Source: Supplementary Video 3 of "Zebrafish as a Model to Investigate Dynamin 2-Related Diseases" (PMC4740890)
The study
The authors use zebrafish to study dynamin-2, a GTPase that mediates membrane fission and whose human gene, DNM2, is mutated in a muscle disease (centronuclear myopathy) and a nerve disease (a form of Charcot-Marie-Tooth neuropathy). They knock down the zebrafish gene dnm2a with morpholinos or inject human DNM2 mRNAs, then examine movement, muscle and motor neurons.

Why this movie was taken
It is one of three touch-test movies at 3 days post fertilization. By its caption and file order, this one shows an animal injected with I5E6dnm2a-MO, a morpholino against the intron 5/exon 6 splice site of dnm2a (0.32 pmol per embryo). The companion movies show a standard control morpholino and a second dnm2a morpholino. Animals tested were from the class with completely formed somites. In the test, a needle gently touches the tail. Single panel, transmitted light, no fluorescent marker; no labels, clock or scale bar in the frames seen. Frame interval and scale are not stated; many frames are duplicates.

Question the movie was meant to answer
How does an animal injected with this morpholino respond to touch, and how does it move, if at all?

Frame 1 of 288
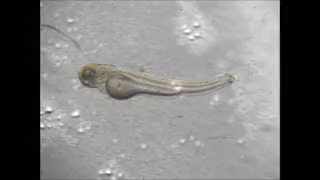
The larva is at rest on its side before any touch that I can see, and the test will ask whether its escape circuit can still turn a touch into swimming. In zebrafish of this age, mechanosensory neurons in the tail skin (Rohon-Beard cells, increasingly joined by dorsal root ganglion neurons) excite spinal interneurons and hindbrain reticulospinal cells. Motor neurons then release acetylcholine onto the segmented trunk muscle, where the action potential spreads down T-tubules and triggers calcium release. A healthy larva bends sharply, then swims away by alternating left and right contractions.

Dynamin-2 pinches off endocytic vesicles, and other work links it to T-tubule organization and to peripheral nerve, so losing dnm2a could weaken this chain in muscle, nerve or both. Behaviour alone will not say which.

The body plan is in place: head and eye, a rounded yolk with its extension beneath the trunk, and a continuous body axis. The tail curves gently dorsally and ends bluntly, and the yolk still looks substantial, which may reflect mild malformation or delay, although individual somites and the thin fin fold are not resolved. Pigment is sparse, whether from delay or from treatment to suppress it. A single frame cannot show whether the animal can move.

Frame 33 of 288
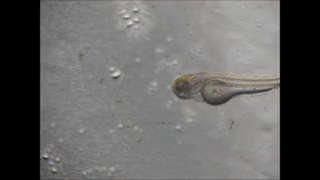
The larva stays motionless through most of this interval, with no trunk bend or spontaneous twitch. It is then abruptly displaced between frames 28 and 33, but this cannot yet be credited to its own muscle. Marks on the dish shift one way while the larva shifts the other, so the dish was moved and the animal also travelled roughly a body length relative to it, in the direction of its tail.

Zebrafish escapes normally begin with a sharp bend and drive the body headfirst. This larva instead keeps the same heading, lies on its side and has a straight visible trunk, with no contraction caught. Passive carriage by moving medium or an unseen needle is therefore probably the simplest explanation, although a fast turn and return, or a cut in the recording, could be missed between frames. The tail now lies outside the view, so neither the touch nor any tail beat can be judged, and this is not yet evidence for either a working or a failed escape circuit.

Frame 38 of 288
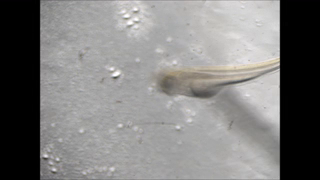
The larva now moves relative to the dish for the first time with the needle in view, so this is probably the stimulus and possibly the start of a response. The out-of-focus dark shaft, either the needle or its shadow, reaches the yolk extension. Dish marks stay fixed while the body shifts a short way headfirst, its head blurred and its trunk sloping dorsally toward the tail.

Active contraction would mean that touch-sensitive neurons, spinal cord and muscle are at least partly connected. A push from the needle could also shift and tilt the body, and contact and movement appear together, with no measurable delay. The curve is weak evidence for contraction: one-sided trunk muscle bends a fish left or right, whereas this bend is mainly dorsal and may be the resting tail curvature brought into view. The yolk's shallower outline suggests the body has rolled or lifted, which could also blur the head. Repeated tail beats, or travel after the needle withdraws, would distinguish swimming from being pushed.

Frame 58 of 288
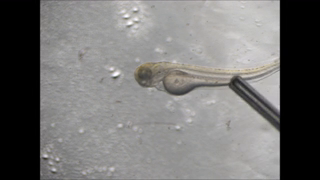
The larva settles after a small headfirst shift and then gives no visible response as the needle crosses its trunk and comes to rest near the vent. It ends on its side a small fraction of a body length further forward, with the needle clear of the body, and its head and trunk then hold the same position. The shift could be a weak swim or passive drift after a push, since no tail beat is caught.

The sharper, full yolk profile supports the earlier roll or lift being temporary. The dorsal tail curve persists at rest, so it is probably body shape rather than contraction.

The needle is now nearly in the larva's focal plane, making contact plausible but not certain. If it is touching, the stimulus has failed to evoke a visible trunk bend so far, through weak contact, raised sensory threshold, or impaired nerve or muscle. The tail tip remains out of view, so a small flick there could be missed.

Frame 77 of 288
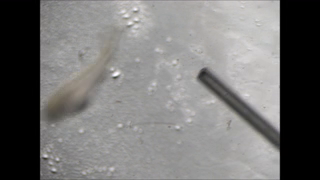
The larva now breaks away headfirst, the strongest sign so far that its touch circuit can drive muscle. First the body tilts, head ventrally and tail dorsally, about the nearly stationary needle; a push or a weak movement could explain that. It then holds still as the needle lifts and returns over the trunk. Between frames 71 and 74 it turns by several tens of degrees and travels a sizeable part of a body length, then keeps going at frame 77, clear of a needle that has barely moved.

Motion continuing without contact favours active swimming over pushing, although a flow pulse is not excluded. The earlier lack of response therefore probably reflected weak contact or a raised threshold rather than paralysis. Sensory input, motor neurons and muscle excitation must retain some function if this is swimming. The blur suggests speed, lifting off the dish, or both. The tail remains curved, but alternating beats are not resolved, so normal strength and coordination cannot be claimed.

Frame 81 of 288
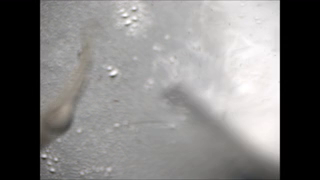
The larva keeps moving headfirst while the needle stays almost still and well clear of it, which strengthens the case for self-propelled swimming over a push. Its head leaves the view and its trunk keeps turning in the same direction, but each step covers less distance than the first breakaway, so the bout may be slowing. The needle blurs and lifts only at the end, too late to have started this movement.

The tail tip now spreads into a faint, forked fan, widest at frame 79, while the trunk near the yolk is sharper. This is the best hint so far of the tail sweeping during one exposure, as spinal motor neurons drive trunk muscle. A translucent caudal fin fold or blended video frames could add to the fan, so left-right alternation remains unproven. Sustained travel suggests repeated contraction, with coasting or residual flow as alternatives. The still-prominent yolk profile shows the larva has not clearly righted itself; weak postural control or yolk bulk could explain that.

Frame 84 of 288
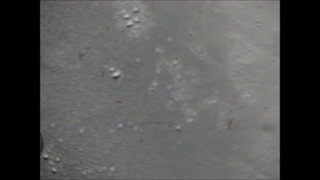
The larva keeps travelling after the needle has lost contact and leaves the field almost completely, which adds to the evidence that the touch set off a swimming bout. Within three frames the trunk, yolk and trailing tail clear the view, leaving only a dark rounded edge on the side where the head went out, perhaps part of the body or its shadow. Dish marks shift only slightly, and in the opposite direction, so dish movement does not explain the exit.

My earlier suggestion that the bout was slowing now looks doubtful, because the tail covered a substantial part of a body length quickly. Repeated trunk muscle contraction, driven by spinal circuits that can outlast the touch, is the likeliest source. The needle also withdraws in this interval, so its wake may have helped, and a short cut in the recording is possible. Tail-beat rhythm, total distance and posture can no longer be judged, so the response is probably present but its strength is unknown.

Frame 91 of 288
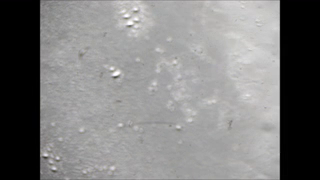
The larva has moved beyond the field and has not swum back by frame 91, so its muscle and nerve function can no longer be followed. The dish marks hold still, which rules out dish movement over this interval and agrees with the touch having carried the animal well away from where it lay.

The dark, sharply rounded edge where the head went out lasts to frame 90 and is gone at 91. The needle was last seen on the opposite side of the field and no shaft crosses it now, so this edge is more likely the last of the body than the needle, and its loss would mean that the larva shifted a little further. The whole field brightens at the same moment, so a shading effect is not excluded. The edge's earlier stillness only reflects duplicated frames, so it says nothing about a pause, and whether the larva is beating its tail, coasting or already at rest is unknown.

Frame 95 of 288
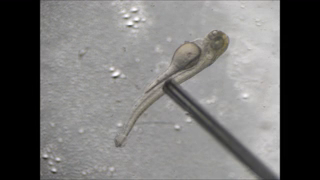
The larva is back in full view with the needle over its trunk, so a second touch trial is probably starting. Nothing shows it swimming back. The dish marks have barely shifted, so the dish was not moved to follow it. Between frames 91 and 95 the animal, needle and sharp focus all appear together, which fits a cut in the recording or the needle pushing or carrying the larva back. This return is therefore not evidence of muscle power.

The larva lies on its side, its body sharp and without the strong sideways bend of an escape. The needle tip overlaps the trunk near the yolk extension, making contact likely but not certain, and one frame cannot show whether a response follows. The same dorsal tail curve after relocation strengthens the view that it is body shape, not contraction. The large yolk also persists, fitting a mild developmental abnormality without separating nerve from muscle. Side-lying argues for neither, because the control-injected larva of the companion movie rests on its side too.

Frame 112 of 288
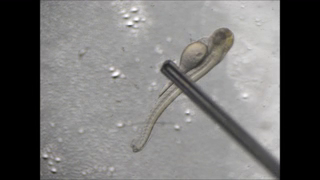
The larva probably stays in place under repeated touches: it shifts and rolls, but does not launch an escape. Through frame 107 it creeps and rotates only slightly as the needle moves over the trunk until its tip reaches past the ventral side. By frame 109 the trunk and tail have swung dorsally by roughly a fifth of a body length while the head hardly travels, and by frame 112 the animal is still again with the needle across it.

The needle tip eases back slightly in the same step and in the same direction as the swing, so it may have hooked the body and dragged it round. The tail tip travels several times further than the needle, however, so a brief weak contraction may have added to the movement. The changed view of the eye supports a roll. Without a strong bend or continued travel, muscle activity remains unproven.

Faint repeating bands, probably myotomes, now show along the tail, consistent with segmented muscle but saying nothing about its strength. Compared with the earlier breakaway, responses to touch look inconsistent, perhaps from uneven contact, a raised threshold or fatigue.

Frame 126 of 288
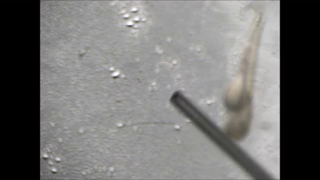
The larva now fires a fast turn that is hard to explain without its own muscle, the clearest sign yet that touch reaches motor neurons and contracts the trunk. It lies still while the needle draws back to the trunk near the vent and sharpens, probably making firmer contact. Between frames 119 and 121 it swings roughly 90 degrees and lifts out of focus, while the needle and dish marks barely move, so a push, wake or recording cut now fits poorly.

The reversal suggests one-sided contraction, as hindbrain reticulospinal cells or spinal circuits drive in zebrafish escapes, though the initial C-bend is not caught. The turn then continues to about 150 degrees, but the yolk region soon nearly stops advancing and the trunk straightens. The bout is probably fading, or the needle shaft beside the head is obstructing it.

My earlier suggestion of fatigue is weakened; uneven contact or a raised threshold better explains the quiet periods. Sustained swimming remains unproven here.

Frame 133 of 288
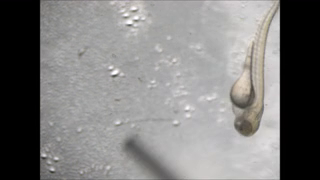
The larva ends its bout and settles, so this touch yielded a fast turn but little onward swimming. Over a few frames the body sinks back into focus with its head almost in place. It stays there as the needle shaft withdraws, so obstruction alone no longer explains the stop: the spinal motor drive has probably ceased. Whether that is a normal short bout, weak drive or weak muscle cannot be told.

As it settles, the body rolls further onto its side. One eye becomes distinct, and the tail swings dorsally to recover its usual curve. The straight trunk I noted earlier was therefore probably partly a change in viewing angle rather than active straightening. Coming to rest on the side need not mean poor postural control, since a control-injected larva also rests this way.

Chevron-like myotome boundaries now run clearly along the trunk, so segmental muscle has formed, though T-tubules are far below this resolution. The clear bulge between yolk and head is probably the pericardial region; mild swelling is possible.

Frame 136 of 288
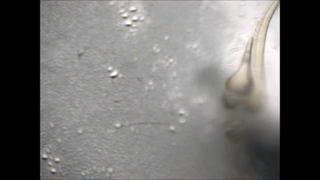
The larva probably remains at rest after its bout, while the needle returns over its head for what may be another touch. The tail and rear trunk keep almost the same position and dorsal curve, with no sideways bend to suggest that motor neurons have recruited the trunk muscle again.

The front half seems to change dramatically: the yolk looks shorter, and the head blurs and separates from it. Dish marks also shift unevenly, most on the side nearer the needle, so the needle is probably bending the water surface and distorting the view. A small head lift or push could be hidden within this, but stretching of the body is not credible.

Contact cannot be confirmed, because the needle is far out of focus. If it does touch, it would be near the head, where trigeminal neurons rather than tail Rohon-Beard cells carry the signal. This quiet moment is therefore not a failed response.

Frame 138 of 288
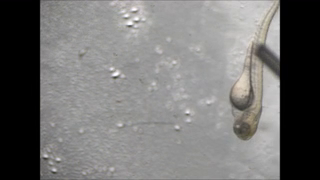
The larva is still at rest, and the needle has moved from beside the head to the trunk near the end of the yolk extension, close to where the earlier fast turn began. This brings the stimulus back to skin served by Rohon-Beard and dorsal root ganglion neurons. The needle tip overlaps the dorsal trunk and is nearly in focus, so contact is plausible, but it arrives only in this frame. The lack of a bend therefore cannot yet be scored as a failed response.

The head, yolk and trunk regain their normal proportions, and the body keeps its side-lying posture and dorsal tail curve. This supports optical distortion at the water surface as the cause of the apparent shortening, with no need for a head lift or contraction. The clear pericardial bulge is distinct again, so it is a persistent feature. Mild oedema remains possible, but neither heartbeat nor circulation can be judged here.

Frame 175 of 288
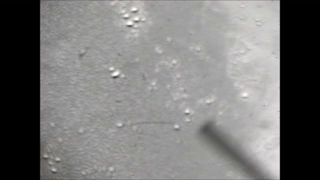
The larva answers this touch with a fast reversal and then swims out of view, so its tail-touch pathway has now produced an escape-like turn more than once. At first it creeps headfirst and rolls slightly as the needle advances across it, probably pushed, because no trunk bend appears. The needle then sharpens against the trunk just behind the yolk, probably making firm contact. By frame 163 the yolk region has moved more than half a body length away and the head points nearly the opposite way, while the needle has barely shifted and the dish marks stay still. A push or recording cut fits this poorly; spinal motor neurons strongly recruiting trunk muscle on one side fits better.

The yolk region then hardly travels until frame 169, when the head looks nearly symmetrical, so the body has rolled off its side. Between frames 169 and 171 the larva swings about 100 degrees back the opposite way. This second turn suggests that muscle on the other side can also be recruited, and that the circuit keeps working well after the touch. The larva then faces away from the needle with a smeared tail trailing behind, and by frame 175 most of its body has cleared the field headfirst, several tenths of a body length in one recorded step. That is propulsion, not turning alone, although individual tail beats are too blurred to judge their strength or rhythm.

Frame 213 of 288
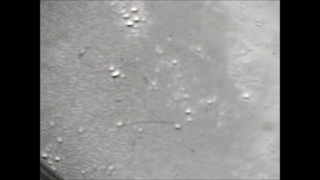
The larva lingers just beyond the field before disappearing, so its third clear bout carried it out but not at once far away. A dark edge shows beside its exit point at frames 176-179, then a blurred, body-toned smudge passes just inside the corner at 180-183 and is gone by 184. This is probably part of the body still turning or gliding, which would mean that movement outlasted the touch by many frames. The animal then stays out of view and does not swim back.

The needle remained close to the touch site while the larva reversed and turned, and withdraws mainly as the animal leaves, with the dish marks almost still. Withdrawal wake and dish movement therefore explain the bout poorly, which is stronger support for self-propulsion than the first exit gave, although wake could have moved the animal a little at the end. Spinal circuits probably kept driving trunk muscle after the reversal, but tail beats, speed and total distance are unseen.

By the last frame a dark, streaked edge enters at a corner of the field. It is more likely the needle shaft than the larva, since no eye, yolk or myotomes can be recognised, so it is not evidence of a swimming return.

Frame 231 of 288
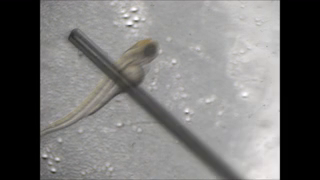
The larva is being carried back into view rather than swimming back. The field stays empty until the needle returns, then head and yolk enter headfirst with the shaft lying across the trunk just behind the yolk. Needle and body then advance together by roughly half a body length, keeping that contact point, while the dish marks stay put. This supports the earlier guess that the needle also brought it back around frame 95.

That the animal could be retrieved suggests its last bout had already ended somewhere outside the field. No strong sideways bend appears while it is pushed, although the shaft probably presses its flank. A slow, steady push may excite touch neurons less than a sharp poke, or a brief twitch may have been missed, so this is not a clear failure to escape. The side-lying posture and mild dorsal tail curve persist, strengthening the view that both are resting features.

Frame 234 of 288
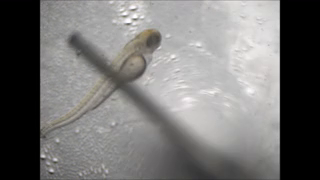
The larva is probably being released and settling passively rather than starting an escape. The needle goes out of focus with its tip almost in place, so it has most likely lifted off the trunk. The larva meanwhile shifts less than a tenth of a body length headfirst, and its trunk keeps the same gentle curve. No one-sided bend appears to suggest that motor neurons have strongly recruited trunk muscle.

The yolk regains its full, sharp outline, and the clear pericardial region reappears between it and the head. The body has therefore probably rolled back onto its side once the shaft stopped pressing on it, with the bulky yolk helping to set that resting posture. A weak twitch could add to the shift, but dish marks also smear and move unevenly around the shaft, so the disturbed water surface may account for part of it. Since the needle is withdrawing, this quiet moment is not a failed touch response.

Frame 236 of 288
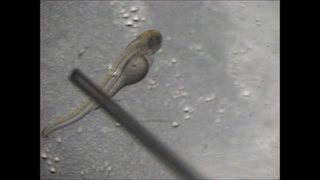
The larva remains at rest while the needle moves tailward for what is probably another touch. The shaft now crosses the trunk near the vent, close to where firm contact preceded the earlier fast turns, so it is again over skin served by Rohon-Beard and dorsal root ganglion neurons. It is sharper than before but not fully in focus, so contact is plausible rather than certain. The head and tail tip barely move and no sideways bend appears, so motor neurons have not visibly recruited the trunk muscle; it is too soon to score a failure.

The yolk now tapers visibly into its extension and the dish marks sharpen, which supports water-surface distortion as part of the small shift in my last note; a slight further roll could also contribute. The pericardial bulge and dorsal tail curve persist with no active movement, as expected of resting anatomy. The blunt tail tip is in view, so a flick there could now be seen.

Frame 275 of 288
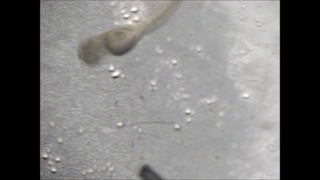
The larva responds again with a large turn, its third after probable firm contact between the yolk and vent, so the touch-to-muscle pathway works repeatedly. It first shifts and rotates slightly without a clear bend as the needle tip draws back onto the trunk and sharpens by frame 244. The same picture is then held until frame 257. At frame 258 the larva is free of the needle, blurred, and turned by roughly 80 degrees, while the tip lies close to where it was and the dish marks hold still. Strong one-sided trunk contraction driven by spinal motor neurons fits this better than a push. The held picture hides the initial bend and the delay after contact; only the blur says that the body was moving fast.

The body then rotates further in the same direction, to about 150 degrees in all, while the yolk region hardly travels. The needle withdraws during this phase, so its wake may contribute. Rotation slows by frame 275, so the bout is probably fading into a glide, with the persistent blur suggesting the body is still lifted off the dish. The turn looks stronger than the onward swimming, as in the second bout. Weak sustained drive, weak muscle or the bulky yolk could explain that, as could a normal brief bout.

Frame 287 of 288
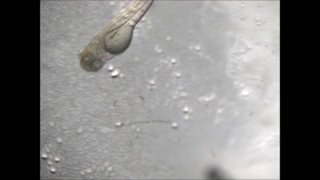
The larva ends its third fast turn and comes to rest, so spinal motor drive has probably stopped and little onward swimming followed. As it sinks back into focus, trunk and yolk sharpen before the head. The body swings about another 15 to 20 degrees, the tail moving dorsally while the yolk region stays almost in place, then holds still from frame 281. The needle is far from the body and withdrawing, so it does not block further swimming. The larva again settles tilted onto its side, yolk in profile and myotomes visible, a resting posture that the control larva shares.

Across the movie, this animal can sense touch and contract its trunk repeatedly, so it is not paralysed. Its responses are inconsistent: two bouts carried it out of view, but two were mostly turns. In the control movie one larva clears the field within two recorded steps of its start, whereas the exits here take five and about seven. That fits weakened nerve or muscle drive, but uneven needle contact, uneven frame timing, unresolved tail beats and one animal per movie prevent a firm conclusion about dnm2a loss.

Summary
Touch on a larva's tail or trunk excites skin mechanosensory neurons, which drive hindbrain and spinal circuits. Motor neurons then contract segmented trunk muscle, normally giving a sharp bend followed by swimming. Here the larva rests on its side (frame 1) and shows little clear response to the first needle contacts (frames 38-58). It then breaks away headfirst between frames 73 and 74, travelling about half a body length in that step, and leaves the field by 84. After probable repositioning by frame 95, light or uncertain contact yields only small shifts, at least one of which the needle may have caused. Three large turns follow once the needle sharpens against the trunk: at 119-126, 157-163 and by 258. The second is a reversal followed by a turn of about 100 degrees back the other way (169-171) and a headfirst exit; part of the larva is probably glimpsed at the field edge until 183, and the needle brings it back by 231. The first and third give rotations of about 150 degrees but little travel, and the larva settles tilted onto its side by 133 and 281. Motion blur, held pictures and missing intermediate frames hide initial bends and tail beats. Frame interval is unknown, so latency and speed cannot be given.

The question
The animal responds to touch and is not paralysed, but it moves less effectively than the one control larva shown. It swims out of view after the first breakaway (73-84) and after another touch (157-183), and makes two large turns that end nearby (119-133 and 258-281). Movement away from an almost stationary needle over unmoved dish marks supports active contraction. The control larva goes from rest to fully out of view in two recorded steps after one firm contact; the exits here take five and about seven, and two of four bouts do not leave the field. The paper's caption likewise calls this response defective. Whether the cause is nerve, muscle or body shape, and whether dnm2a loss is responsible, needs more animals and even frame timing; the morpholino's identity rests on caption and file order.

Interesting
1. Fast responses follow sharply focused, probably firm needle contact, while earlier contact often does nothing. The control larva also stays still beneath an out-of-focus needle, so missed or light contact explains the quiet periods better than a raised touch threshold. Low to moderate confidence. Calibrated filaments with calcium imaging of Rohon-Beard and motor neurons would separate sensory from motor failure.

2. Turning seems stronger than propulsion in two bouts (119-133, 258-281), yet the bout at 157-183 turns both ways and carries the animal off. The escape command, and probably muscle on both sides, can therefore work, while sustained drive, neuromuscular transmission or muscle endurance may be weak or variable. Low to moderate confidence. High-speed tracking, paired motor neuron-muscle recordings and direct muscle stimulation in control and knockdown larvae would test this.

3. The larva has a bulkier yolk, a dorsally curved blunt tail and a clearer pericardial bulge than the control, and looks shorter if the magnification is the same. In another study, knockdown of the zebrafish gene it calls dnm2 also gave a shortened body, upward tail curve and yolk and pericardial oedema, and 87% of larvae failed to respond to a tail tap, against 4% of controls [PMC3572173]; whether that gene is the dnm2a of this paper was not confirmed. This animal would then be a mild case. Body shape, delay or morpholino toxicity could itself impair swimming. Moderate confidence in the features, low in the cause. Side-lying is not a defect by itself, since the control rests that way. Stage-matched controls, heartbeat imaging, dnm2a mutants and mRNA rescue would help.

